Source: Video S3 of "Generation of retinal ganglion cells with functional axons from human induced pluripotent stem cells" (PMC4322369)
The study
The authors grow human iPSCs (line 409B2) as floating aggregates, then attach them to coated dishes with BDNF, aiming to obtain retinal ganglion cells with long axons, and test the axons' structure and function.

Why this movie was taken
It is part of the axonal transport tests. Alexa Fluor 555-conjugated cholera toxin subunit B, a transport tracer (shown in orange), was injected into the region of the cell clump where the ganglion cell bodies are expected, and axons were filmed live on a DeltaVision system. The text cites Videos S2 and S3 together for an experiment with 1 mM colchicine, a microtubule-disrupting drug. S3 is probably the colchicine-treated recording, but the paper does not say which video is which, or how long after the drug it was taken. Single panel; printed clock 0 to about 90 s, 113 frames, about 0.8 s apart. "W=625" is probably the wavelength in nm. Scale bar 25 µm.

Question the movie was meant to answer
Does the labelled tracer move along the axons in this condition, and if so, how and in which direction?

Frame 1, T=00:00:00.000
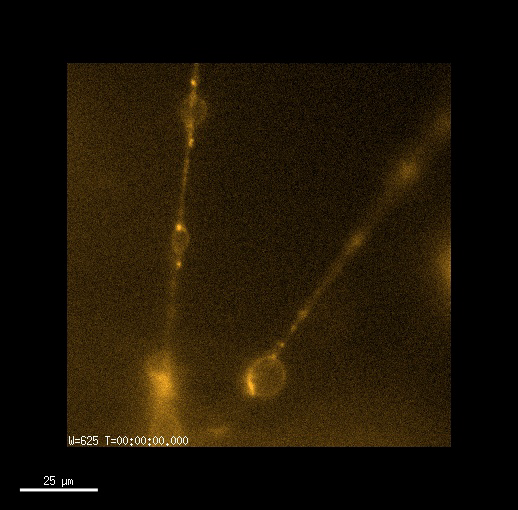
These are axons of iPSC-derived neurons, labelled with cholera toxin B. The toxin subunit binds the ganglioside GM1 on the plasma membrane and is endocytosed, so its fluorescence can mark both the axon surface and the vesicles carrying it. In healthy axons, kinesins move such cargo along microtubules toward the tip and dynein moves it back toward the cell body, typically at around a micrometre per second with pauses. Colchicine binds tubulin and blocks its assembly, so microtubules are gradually lost and the motors lose their tracks. If this is the treated recording, it tests whether transport survives that loss.

The tracer already lies along both axons, so it probably arrived before any block took hold. The axons look abnormal: the left one carries two bodies, the lower about 5 µm wide and 8 µm long, the upper about 8 µm wide, and the other axon meets a sphere about 12 µm wide. The labelled shaft can be followed across the upper body and along one side of the lower one, so these are probably membrane blebs attached beside the axon rather than even dilations of it. Bright puncta sit where axon meets swelling, and a crescent of tracer lines one side of the sphere, perhaps stalled cargo or folded membrane. Microtubule loss could produce such swellings, but so could general degeneration. The sphere might be a swelling along an axon that continues out of focus, a retraction bulb or a small cell body. A single frame cannot show movement, and without an identified soma, direction is undefined.

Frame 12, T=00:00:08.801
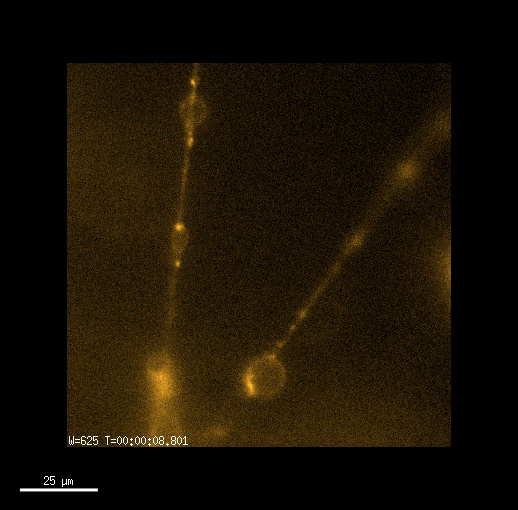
The axons are holding their tracer in place: over nearly 9 s, no resolved punctum travels along either one. A vesicle carried steadily at about 1 µm/s would have covered roughly 9 µm, yet the bright spots flanking both swellings of the left axon, and the beads leading to the sphere on the other, stay within about half a micrometre of where they began. Spots on both axons shift the same way by about 0.2-0.4 µm, which fits drift of the whole sample better than motors moving individual cargo.

This is what lost microtubule tracks would produce, but it doesn't prove colchicine acted. Endosomes can pause this long in healthy axons, degenerating axons may lack ATP for their motors, and some spots may be toxin on folded surface membrane rather than vesicles. Dim or small carriers could also escape detection. The swellings and sphere neither grow nor collapse, so any blebbing is slow or already finished.

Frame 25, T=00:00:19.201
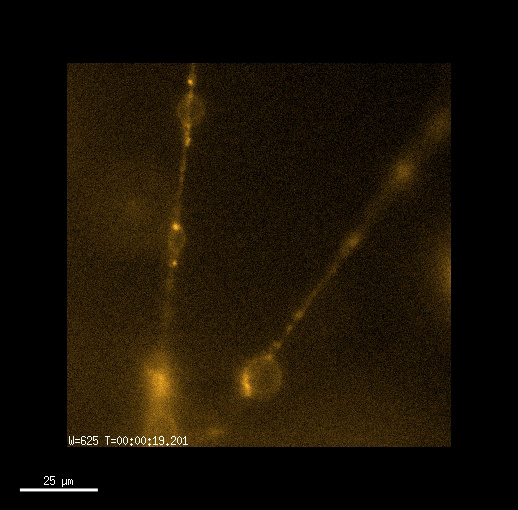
The axons still carry no resolvable tracer cargo along their length, and the standstill now spans about 19 s. Both axons, the sphere and the blurred material beyond them move sideways together by about 1 µm, which is sample or stage drift. Relative to one another, the puncta flanking the lower swelling stay about 12 µm apart, and the beads near the sphere keep their spacing to within about half a micrometre. Their net speed over this interval is therefore below roughly 0.05 µm/s, far under typical motor-driven runs.

The bright spots next to the swellings are probably cargo or membrane held at the necks. The axon just below the upper swelling looks more beaded, but with no puncta seen travelling there, a slight focus change is the simpler explanation. Swelling sizes stay constant, so the axons are not actively blebbing on this timescale. Lost microtubules remain a plausible cause, but energy failure would look the same.

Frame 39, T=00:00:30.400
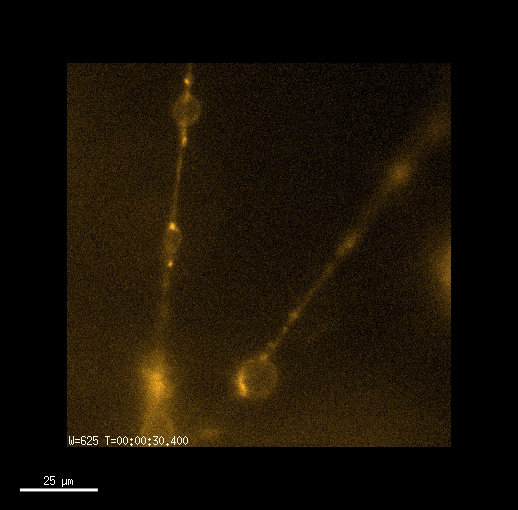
The axons still show no resolved tracer transport, and the pause now lasts about 30 s. A vesicle carried steadily at 1 µm/s would have travelled about 11 µm since the last note. Instead, the puncta flanking the lower swelling stay about 12 µm apart, and the beads leading to the sphere keep their order and spacing to within about half a micrometre. Both axons shift sideways by about 1.1-1.4 µm, carrying sphere and swellings along, so this is mostly drift again.

The stillness of the brightest spots is weaker evidence of a block than it looks. In the paper's companion Video S2, which apparently shows the same two axons, bright deposits at matching spacings also stay put while dimmer tracer moves along the sphere-bearing axon. The bright spots are therefore probably anchored cargo or membrane-bound toxin in either state. The more telling sign is that no dimmer tracer moves along the sphere-bearing axon here. The faint, blurred streak beside the right axon lies off its shaft, so it isn't evidence of axonal cargo.

The swellings and the sphere's crescent persist without clear growth or redistribution, so the membrane is not visibly remodelling. Nothing here separates colchicine's effect from general degeneration.

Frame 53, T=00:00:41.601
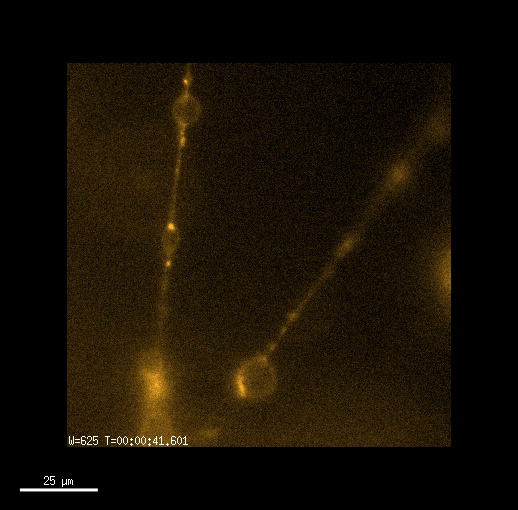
The axons still don't move their bright tracer deposits, and the standstill now lasts about 42 s, close to half the recording. The puncta flanking the lower swelling of the left axon remain about 12 µm apart, and the beads near the sphere keep their order, shifting by no more than about half a micrometre relative to it. The persistence of the largest deposits at the necks fits cargo trapped or anchored where the axon changes calibre, though toxin on folded surface membrane remains possible.

Between the two swellings, the shaft shows faint, uneven beading. Its clearest bead stays about 10 µm below the deposit under the upper swelling, so this dimmer label is held too, and its flicker is probably noise. Along the sphere-bearing axon, tracer as dim as the moving tracer in companion Video S2 would have stood out, and none is seen to run. Still dimmer carriers, or very short movements, can't be excluded.

The swellings and the sphere's crescent keep their form, so the axons are neither visibly recovering nor fragmenting. The cause of the stall remains unresolved.

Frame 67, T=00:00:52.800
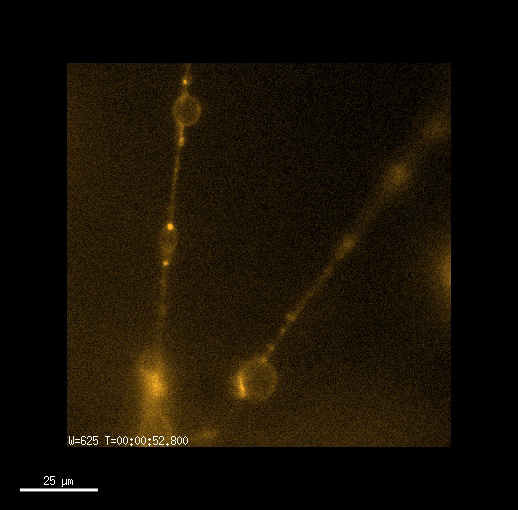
The left axon is flexing and its upper swelling begins to roll around the shaft, while its bright tracer deposits still don't travel. The shaft, which ran across the face of the upper swelling until now, comes to lie toward one side of it, and at the lower swelling the shaft has passed from one side toward the middle. A bleb attached beside the axon would do this if the axon twisted, though a change of tilt could look similar. As the upper bleb swings sideways, its equator would enter the focal plane, which may be why its rim looks crisper without clear enlargement.

The punctum below the lower swelling also slides sideways by about 0.8 µm and the one above by only about 0.3 µm, while the sphere on the other axon barely moves. This is local bending rather than the earlier shared drift. Because the shift runs across the axon and the two puncta stay about 12 µm apart, it isn't motor-driven travel. The shaft is probably loosely attached and yielding to fluid movement, though slow changes in tension could do the same.

A faint bead between the swellings also stays at much the same level, extending the standstill to dimmer label. At about 53 s, persistent stalling fits lost tracks, inactive motors or anchored label, and the flexing doesn't distinguish among them.

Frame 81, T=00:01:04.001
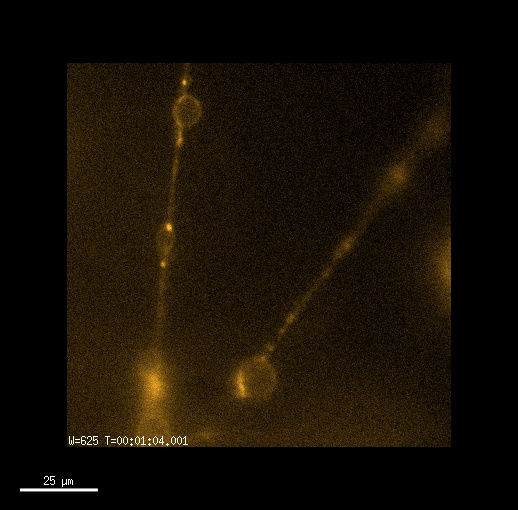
The left axon keeps bending and its swellings keep rolling around the shaft, while no bright tracer cargo travels along it at 64 s. The upper swelling now sits clearly to one side of the shaft, its centre about 1.5 µm from the line between its flanking deposits, against about 1.1 µm at the last note. The lower swelling moves toward the opposite side, leaning more than 1 µm relative to its upper punctum. Opposite shifts at two levels are hard to get from drift or simple bending, and probably mean that the shaft is twisting with the blebs attached.

Mostly after the clock passes one minute, the punctum below the lower swelling also moves about 0.7 µm across the axon and the one above only about 0.3 µm, with their separation still about 12 µm. The axon is probably compliant and unevenly attached, as microtubule loss could make it, but fluid movement acting on a degenerating axon could do the same.

Along the other axon, the beads keep their order. The largest one near the sphere shifts by only about half a micrometre toward it over this interval as its outline changes, far too slowly for fast transport. The stall persists, its cause unresolved.

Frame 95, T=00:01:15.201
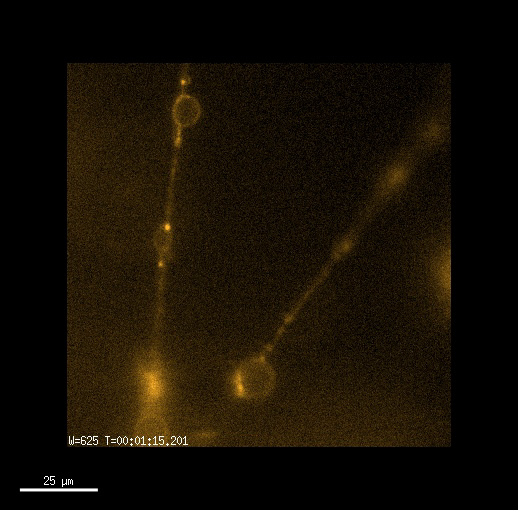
The left axon's swellings finish rolling across the shaft, while its bright tracer stays in place, now for 75 s. By about 72 s, the shaft runs along one edge of the upper swelling and along the opposite edge of the lower one. Both are therefore probably side-attached blebs carried round by a twisting shaft. The left axon and the sphere also shift the same way by about 0.4-0.9 µm, partly shared drift, with more around the lower swelling, where the shaft is probably loosely held.

The puncta flanking the lower swelling remain about 12 µm apart, so over the whole recording they have separated or converged at less than about 0.01 µm/s. That is about a hundredfold below typical fast transport. Bright deposits at matching positions also stay still in companion Video S2, so they are probably tethered cargo or membrane-bound toxin, and the missing runs of dimmer tracer along the other axon matter more.

Beside the topmost punctum, a faint ring perhaps 2-3 µm wide is now clearer, on the same side as the upper swelling. It is probably a small bleb turned into view or brought into focus rather than a new one, and it suggests that some bright deposits sit on small membrane swellings rather than being free vesicles. Beads on the other axon fade or blur in place, without a path to suggest departure.

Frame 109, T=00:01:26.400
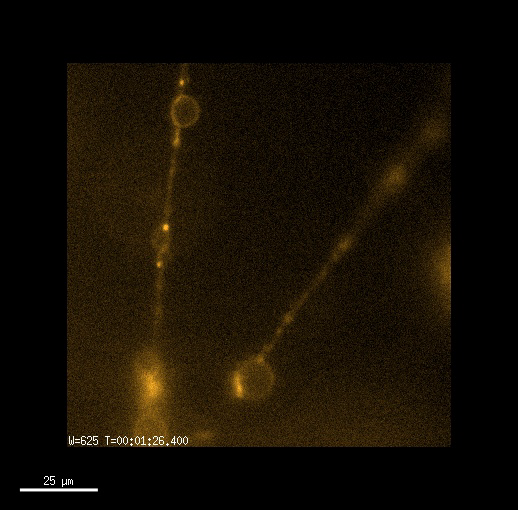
The axons still don't transport their bright tracer deposits at 86 s, close to the end of the recording. The puncta flanking the left axon's lower swelling remain about 12 µm apart, and the deposit below the upper swelling stays at its neck. Both swellings and the other axon's sphere shift the same way by about 0.3-0.4 µm, so this is shared drift without clear new bending. The swellings also stop rolling and hold their positions on opposite sides of the shaft.

A faint brighter strip runs down the side of the lower swelling to its base, varying in sharpness but following no path toward either punctum. It is probably the axon shaft itself, exposed beside the displaced bleb, rather than a separate deposit. The small ring beside the topmost punctum remains faintly visible, so a small membrane swelling there is likely but still tentative.

For the movie's question, these axons show no sustained transport, so no direction can be assigned. In companion Video S2, tracer runs both ways at about 0.4-0.9 µm/s along what appears to be this sphere-bearing axon, so it was probably able to transport in another state. That fits colchicine removing the tracks, but showing that the drug caused the loss would need a known drug timing, matched untreated axons filmed as long, plus evidence of microtubule loss and continued viability.

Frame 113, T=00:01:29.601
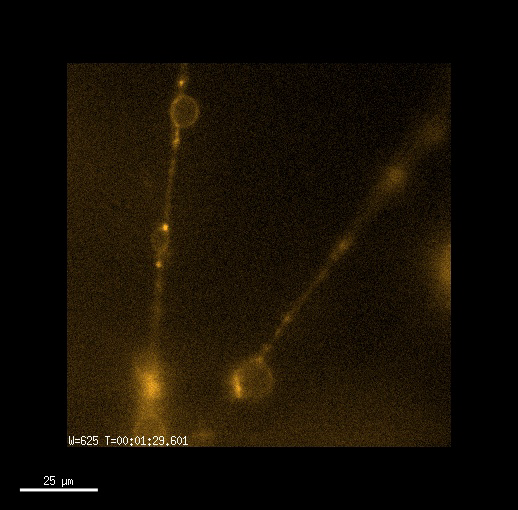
The axons end the recording with their bright tracer still held in place, although the left axon has bent and its swellings have rolled to opposite sides of the shaft. Over these last 3 s, cargo moving steadily at 1 µm/s would have advanced about 3 µm, but the puncta flanking the left axon's lower swelling stay about 12 µm apart and the deposit below the upper swelling keeps its position. Both axons shift together by no more than about 0.3 µm, which is drift. The faint strip beside the lower swelling blurs and partly re-forms without a path, as expected if it is the shaft seen through noise.

Because the standstill is present from the first frames, the movie captures an established state rather than the onset of a block. In other neurons, colchicine depletes axonal microtubules over minutes to hours, and stable ones resist longer, so a prior drug effect is plausible. Inactive motors or degeneration remain possible, and surface-bound toxin could explain the bright spots but not the absence of dimmer moving tracer.

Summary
Cholera toxin B binds GM1 on the membrane and enters endosomes. In healthy neurons, dynein and kinesins carry such cargo along microtubules. These axons already contained tracer at 0 s, but no resolved label visibly travelled along a shaft through 89.6 s. The puncta flanking the left axon's lower swelling stayed about 12 µm apart, and the other axon's beads kept their order and approximate spacing. Shared drift carried everything about 4 µm sideways. The left axon also bowed near its lower swelling, where the lower punctum moved roughly 2 µm farther sideways than the upper one, mainly between about 42 and 75 s. Over much the same time, both swellings rolled across the shaft: the upper one went from straddling it to lying beside it, and the lower one crossed to the opposite side. The upper swelling measures about 7-8 µm wide at first and 8-9 µm later, but its rim sharpened as it swung sideways, so real growth is uncertain. The 12 µm sphere and its crescent persisted. Transport was therefore stalled from start to end in swollen axons that bent and probably twisted, without visible recovery or fragmentation.

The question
Largely answered for this movie, but not its cause. The tracer does not visibly move along these axons, so it has no transport direction. Comparing 0, 19.2, 52.8, 75.2 and 89.6 s shows this best: the label shifts sideways with the axons while its spacing along them persists. Companion Video S2 gives a useful contrast. It apparently shows the same two axons, with bright deposits at matching spacings (about 18 and 28 µm there, 19 and 28 µm here). Those deposits are still in both videos, so their stillness alone says little. In S2, however, dimmer tracer runs both ways at about 0.4-0.9 µm/s along the sphere-bearing axon, whereas here no run of the brightness of S2's clearest mover is detectable. The left axon shows no clear runs in either video, so it is not informative. Fainter or very short movements could be missed. The axon in S2 also has fewer and smaller swellings. This makes S3 probably the colchicine-treated state, but neither video is labelled with its treatment or timing, and inactive motors or degeneration fit too. Known drug timing, untreated axons filmed as long, tubulin imaging and a viability test would be needed.

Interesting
First, the left axon's swellings roll in opposite directions across the shaft, mostly from about 42 to 72 s: by the end, the upper lies about 1.7 µm to one side of the line between its flanking deposits and the lower about 0.8 µm to the other side. They are probably side-attached blebs on a twisting axon, rather than concentric dilations. The movement is clear, twisting is a guess. Three-dimensional imaging with a membrane and a cytoplasmic dye would test it.

Second, the sphere keeps a tracer crescent on one side throughout. This could be a GM1-rich domain, folded membrane or contact with a neighbouring membrane. In S2 the matching body is spindle-shaped, also with bright label on one side, and the axon continues beyond it, so it is probably a swelling along the axon rather than its end. A second membrane dye, photobleaching recovery and electron microscopy could identify the crescent.

Third, beads near the sphere lie about 4–7 µm apart. They may reflect tension-driven membrane pearling after cytoskeletal loss, or stalled organelles. Confidence is low, because stationary beads also occur in S2 beside moving tracer. Tubulin and organelle labels, with taxol pretreatment or changed osmolarity, would test this.

